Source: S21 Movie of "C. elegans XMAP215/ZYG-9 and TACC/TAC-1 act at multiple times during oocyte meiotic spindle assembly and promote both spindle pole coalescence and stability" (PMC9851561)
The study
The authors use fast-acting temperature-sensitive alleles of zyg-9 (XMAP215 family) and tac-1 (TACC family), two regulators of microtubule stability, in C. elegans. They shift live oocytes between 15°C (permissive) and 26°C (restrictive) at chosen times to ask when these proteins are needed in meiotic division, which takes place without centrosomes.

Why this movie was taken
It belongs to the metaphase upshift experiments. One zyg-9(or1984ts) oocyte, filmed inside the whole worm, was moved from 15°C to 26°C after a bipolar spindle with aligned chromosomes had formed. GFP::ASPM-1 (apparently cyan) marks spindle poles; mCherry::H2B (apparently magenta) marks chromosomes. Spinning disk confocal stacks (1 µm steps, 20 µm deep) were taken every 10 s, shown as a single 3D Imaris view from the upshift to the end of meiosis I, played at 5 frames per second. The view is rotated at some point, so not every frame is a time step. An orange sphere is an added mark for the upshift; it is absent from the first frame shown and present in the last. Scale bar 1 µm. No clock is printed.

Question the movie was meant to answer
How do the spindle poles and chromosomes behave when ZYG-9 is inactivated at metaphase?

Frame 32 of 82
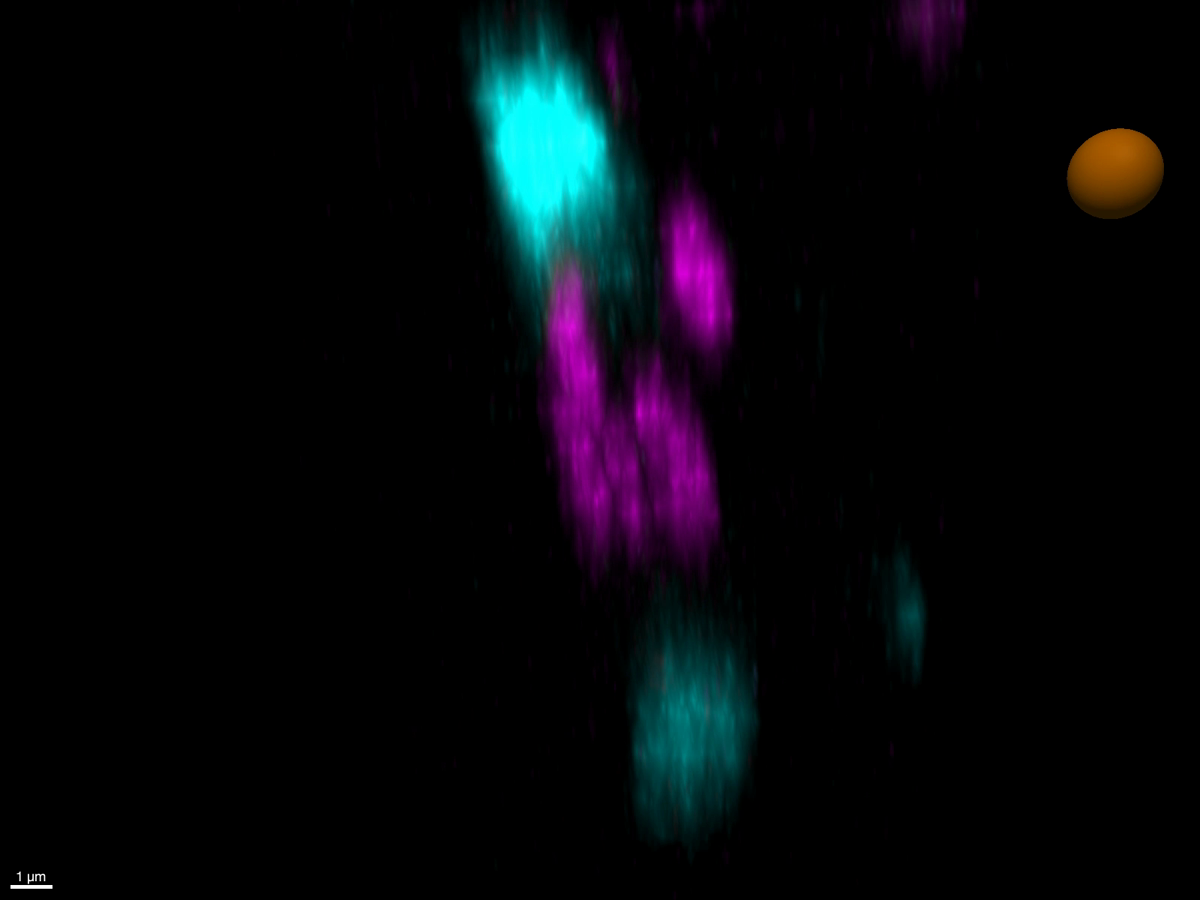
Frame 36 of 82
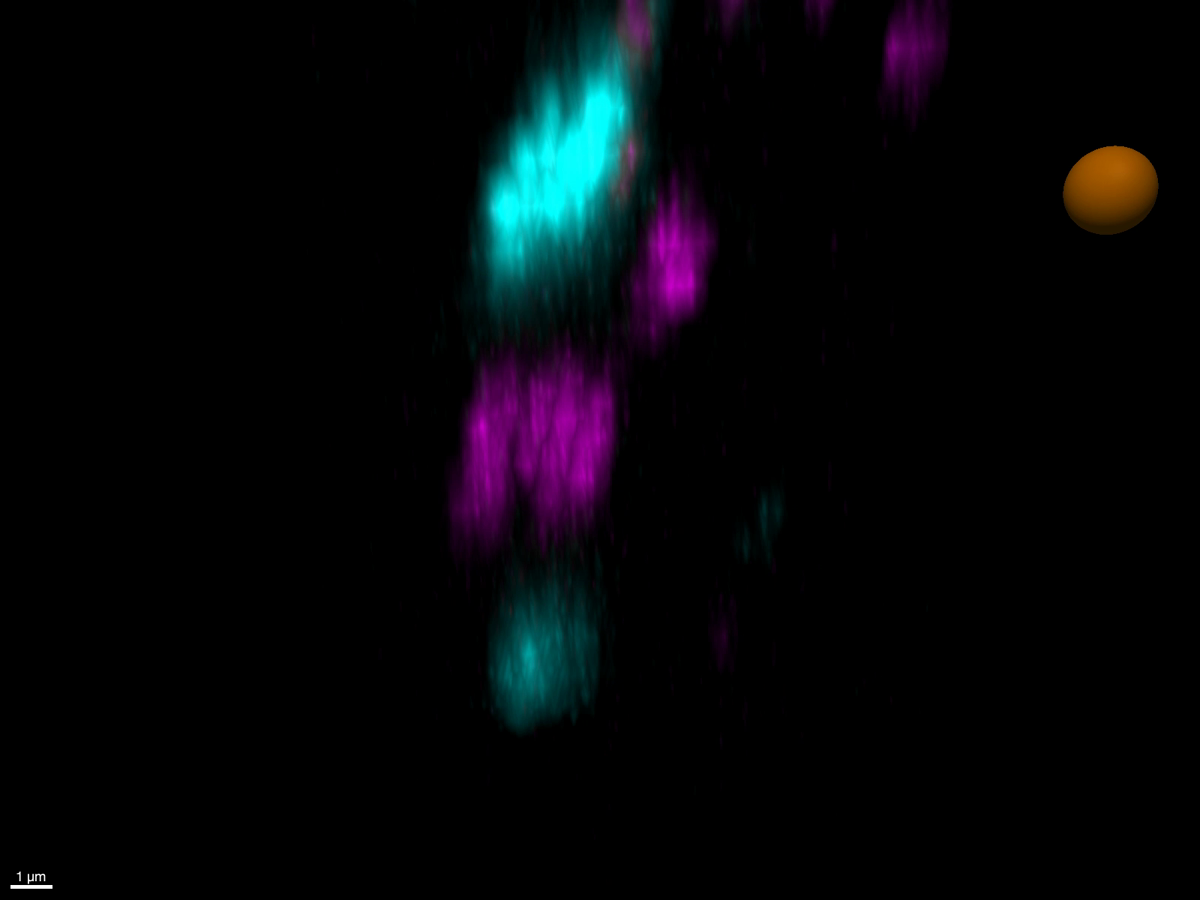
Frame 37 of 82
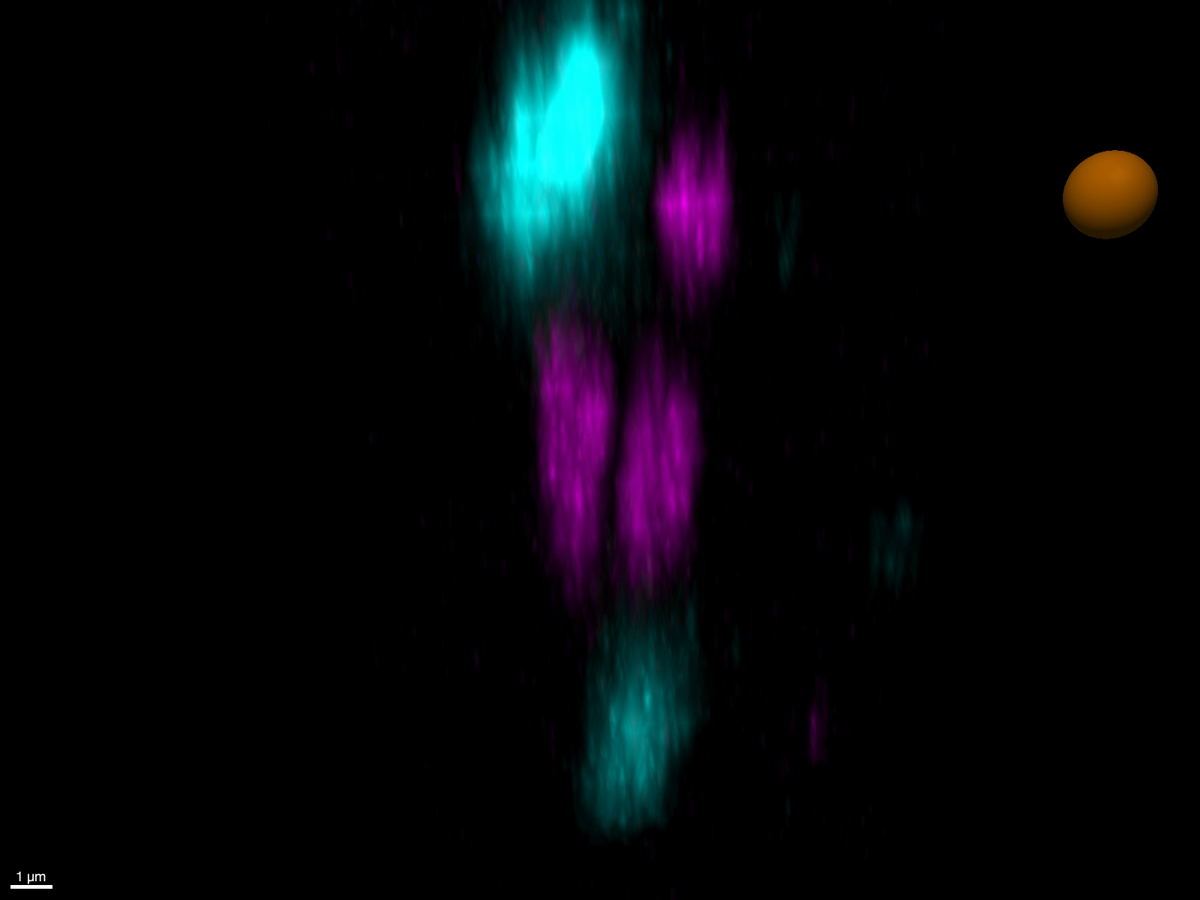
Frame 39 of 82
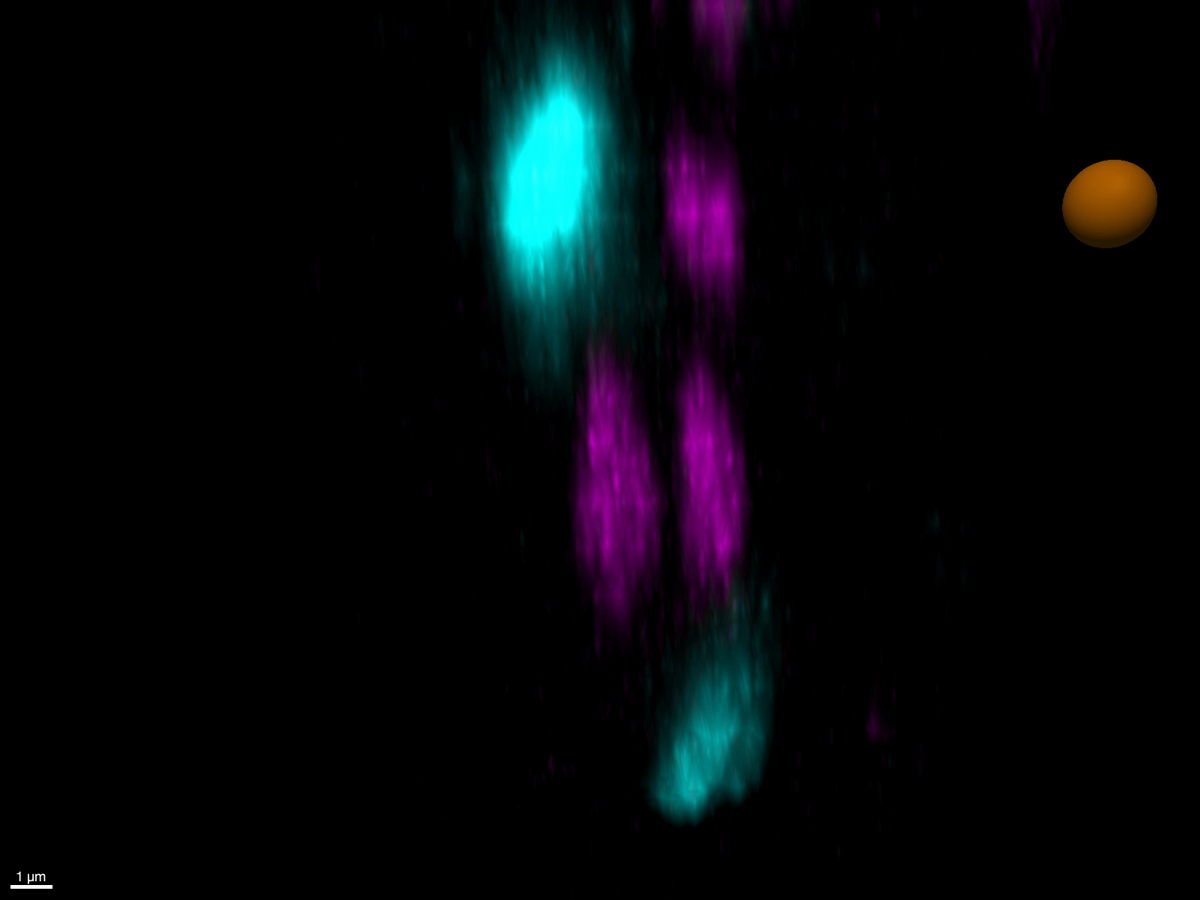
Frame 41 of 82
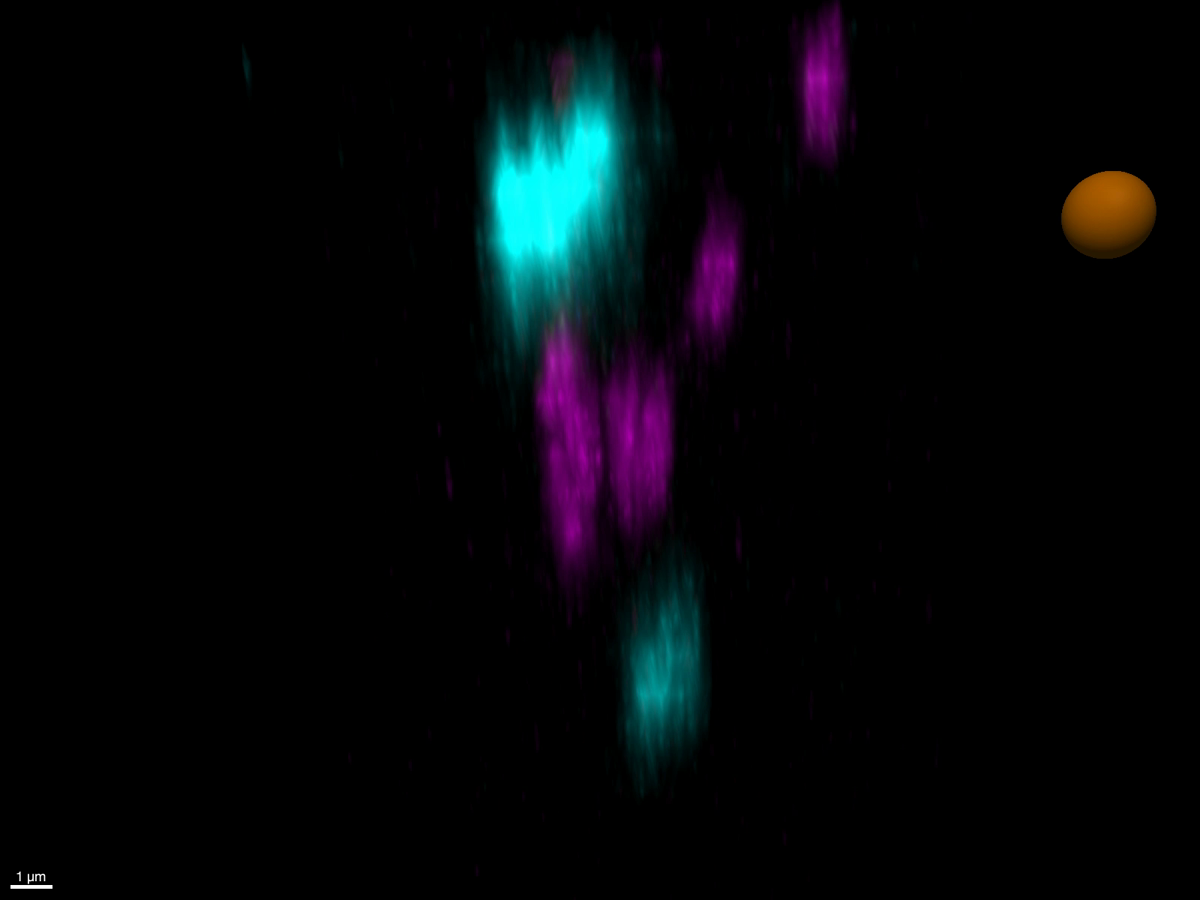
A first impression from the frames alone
A bivalent stays off the plate for minutes, moves in and out, and joins only as the spindle shortens. Seen: one H2B body sits about a fifth to a quarter of the way from the stronger pole with a dark gap to the group (frames 35-45). It comes nearer around frames 40-42, moves away by 44-45, then becomes continuous with the plate in frames 47-51 as the poles close in. Known: control bivalents stay near the equator without oscillating [PMC10329006]. Inference: losing ZYG-9 at metaphase may unbalance forces on individual bivalents while leaving bipolarity intact, and preanaphase shortening may rescue a stray one. Main alternative: the spindle is rotating and depth is stretched, so from about frame 44 the body could be the far edge of a tilted plate. The turned view that argues against tilt covers only frames 9-29.

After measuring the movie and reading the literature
Stray chromosome pair sits near one pole
In one worm egg whose ZYG-9 was switched off after the spindle had formed, a chromosome pair left the middle and stayed near one pole for about three minutes, as the paper itself marks; its apparent wobble cannot be separated from motion in depth, and in two other eggs the stray pair did not return when the spindle shortened.

Two tests the claim needs could not be run: tracking in calibrated depth, and a wild-type oocyte upshifted at metaphase. Neither raw stacks nor such a movie was available.

Six bivalents of a worm oocyte normally line up midway between two poles and, in tracked controls, do not oscillate. Here ZYG-9 is inactivated after they have lined up.

The firm part is one bivalent in one oocyte. Level with the others at frames 3-4, it leaves at frames 5-6, 40-50 s after the upshift, and lies a quarter of the way from the stronger pole by frame 9 and an eighth by frame 39. It is still apart at frame 46, about 190 s later, once the frozen rotated view is discounted. The gap survives all four depth scales tried. A poleward stray also lasts into shortening in 2 of 2 other error movies, S20 and S22.

The in-and-out movement is one excursion. The gap falls from 0.41 to about 0.26 of the pole distance at frames 40-42, then rises to 0.47-0.55, well above the scatter of the other bivalents and beyond the compression of the rest of the spindle. Yet in those frames the projected spindle shortens, the bivalent's outline halves, and the stack edge cuts the strong pole. The unrotated view shows the spindle nearly end-on, so tilt or worm motion acts along the measured direction. In S20, the only other track, the stray moves outward only (0 of 1).

Joining at frames 47-49 coincides with shortening and with the axis turning. With depth halved, the bivalent hardly moves while the spindle turns. Rescue by shortening is opposed by both other strays: that in S20 is still outside its pole after the spindle has halved and is arrowed at anaphase, and that in S22 is still apart at frame 66. Also, a second displaced body here may have returned before shortening.

The source paper reports the main point. It counts such errors in 11 of 47 mutant oocytes, names this movie for one, and Fig 6B appears to arrow this body up to shortening. Figs 5, 6, S9 and S10 were opened; Fig 7, S2, S11 and S13 were not. Left as new are a trajectory and a rejoining time from one oocyte. Cause is untested: no force was measured, and the clear ectopic pole lies near the weaker pole, opposite the stray. Acute ZYG-9 loss elsewhere fragments poles and splays bundles off chromosomes, which could explain it.

Verdict: a real stray bivalent, already in print; oscillation is unproven, and rescue by shortening fails in the other movies.

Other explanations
1. Only the edge of a tilted plate in stretched depth (about 8%). For: spindle nearly end-on in the unrotated view; the body becomes the rim after shortening. Against: dark gap and positive axial gap at all four depth scales to frame 46; authors score an error. Tilt out of the picture plane was not correctable.
2. True in-and-out motion from unbalanced forces (about 25-35% for real motion; the force cause is untested). For: larger than group scatter and compression. Against: 1 excursion, 3 frames, coinciding depth motion; S20 tracked outward only (0.26 at f16, 0.17 at f23, 0.09 at f25).
3. Rescue by spindle shortening (about 15%). For: timing here. Against: S20 stray still beside the outside of the pole at frames 36-40, after pole distance fell from 633 to about 311-350 px, and still arrowed at anaphase in S9B top row; S22 stray still apart at frame 66; in this oocyte another displaced body may have rejoined before shortening.
4. The ectopic ASPM-1 focus displaced it (the paper's association; cannot tell). The clear focus lies near the weak pole, the body near the strong one; a faint focus beside the body in 37-46 is too weak to use.
5. Unrelated background H2B body (about 3%). Against: traced back into the plate at frames 3-5 and later merges.

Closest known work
PMC9851561 (source, opened) is nearest: same persistent stray bivalent, apparently the same oocyte; left over as new are only a trajectory and a rejoining time from one oocyte. PMC10329006 (opened): 4D tracking; control bivalents do not oscillate, 95.2% congressed at anaphase onset, 58.3% after KNL-1 depletion; no ZYG-9 experiment. PMC9757581 (opened): acute ZYG-9 loss fragments poles and splays midspindle bundles off chromosomes; no stray-bivalent trajectory in the passages read. Katanin upshift work (McNally 2014, PMC3967969) known only through citations in the source and rebuttal; not opened, not returned by searches.

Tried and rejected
Automatic stray picking failed at frame 36 (a check took a 970-px speck), replaced by the centroid; a check values after frame 48 are not used because the body is merged. Automatic pole and body finding in S20 fails after about frame 30, when signals merge, so late S20 is judged by eye. Dividing y by 1-2.5 did not remove the gap. Stack clipping as sole cause of the approach: rejected, the body lies about 130 px below the cut at frame 42. Camera pan (sphere y 161 to 277 and back, size constant): cannot change axial fractions, a tilt could. Controls: S1 frame 58 shows an H2B body overlapping one end of the spindle and S13 ends with one body at the side of a pole; background or prometaphase stage is likely but untested, so these movies do not prove absence.

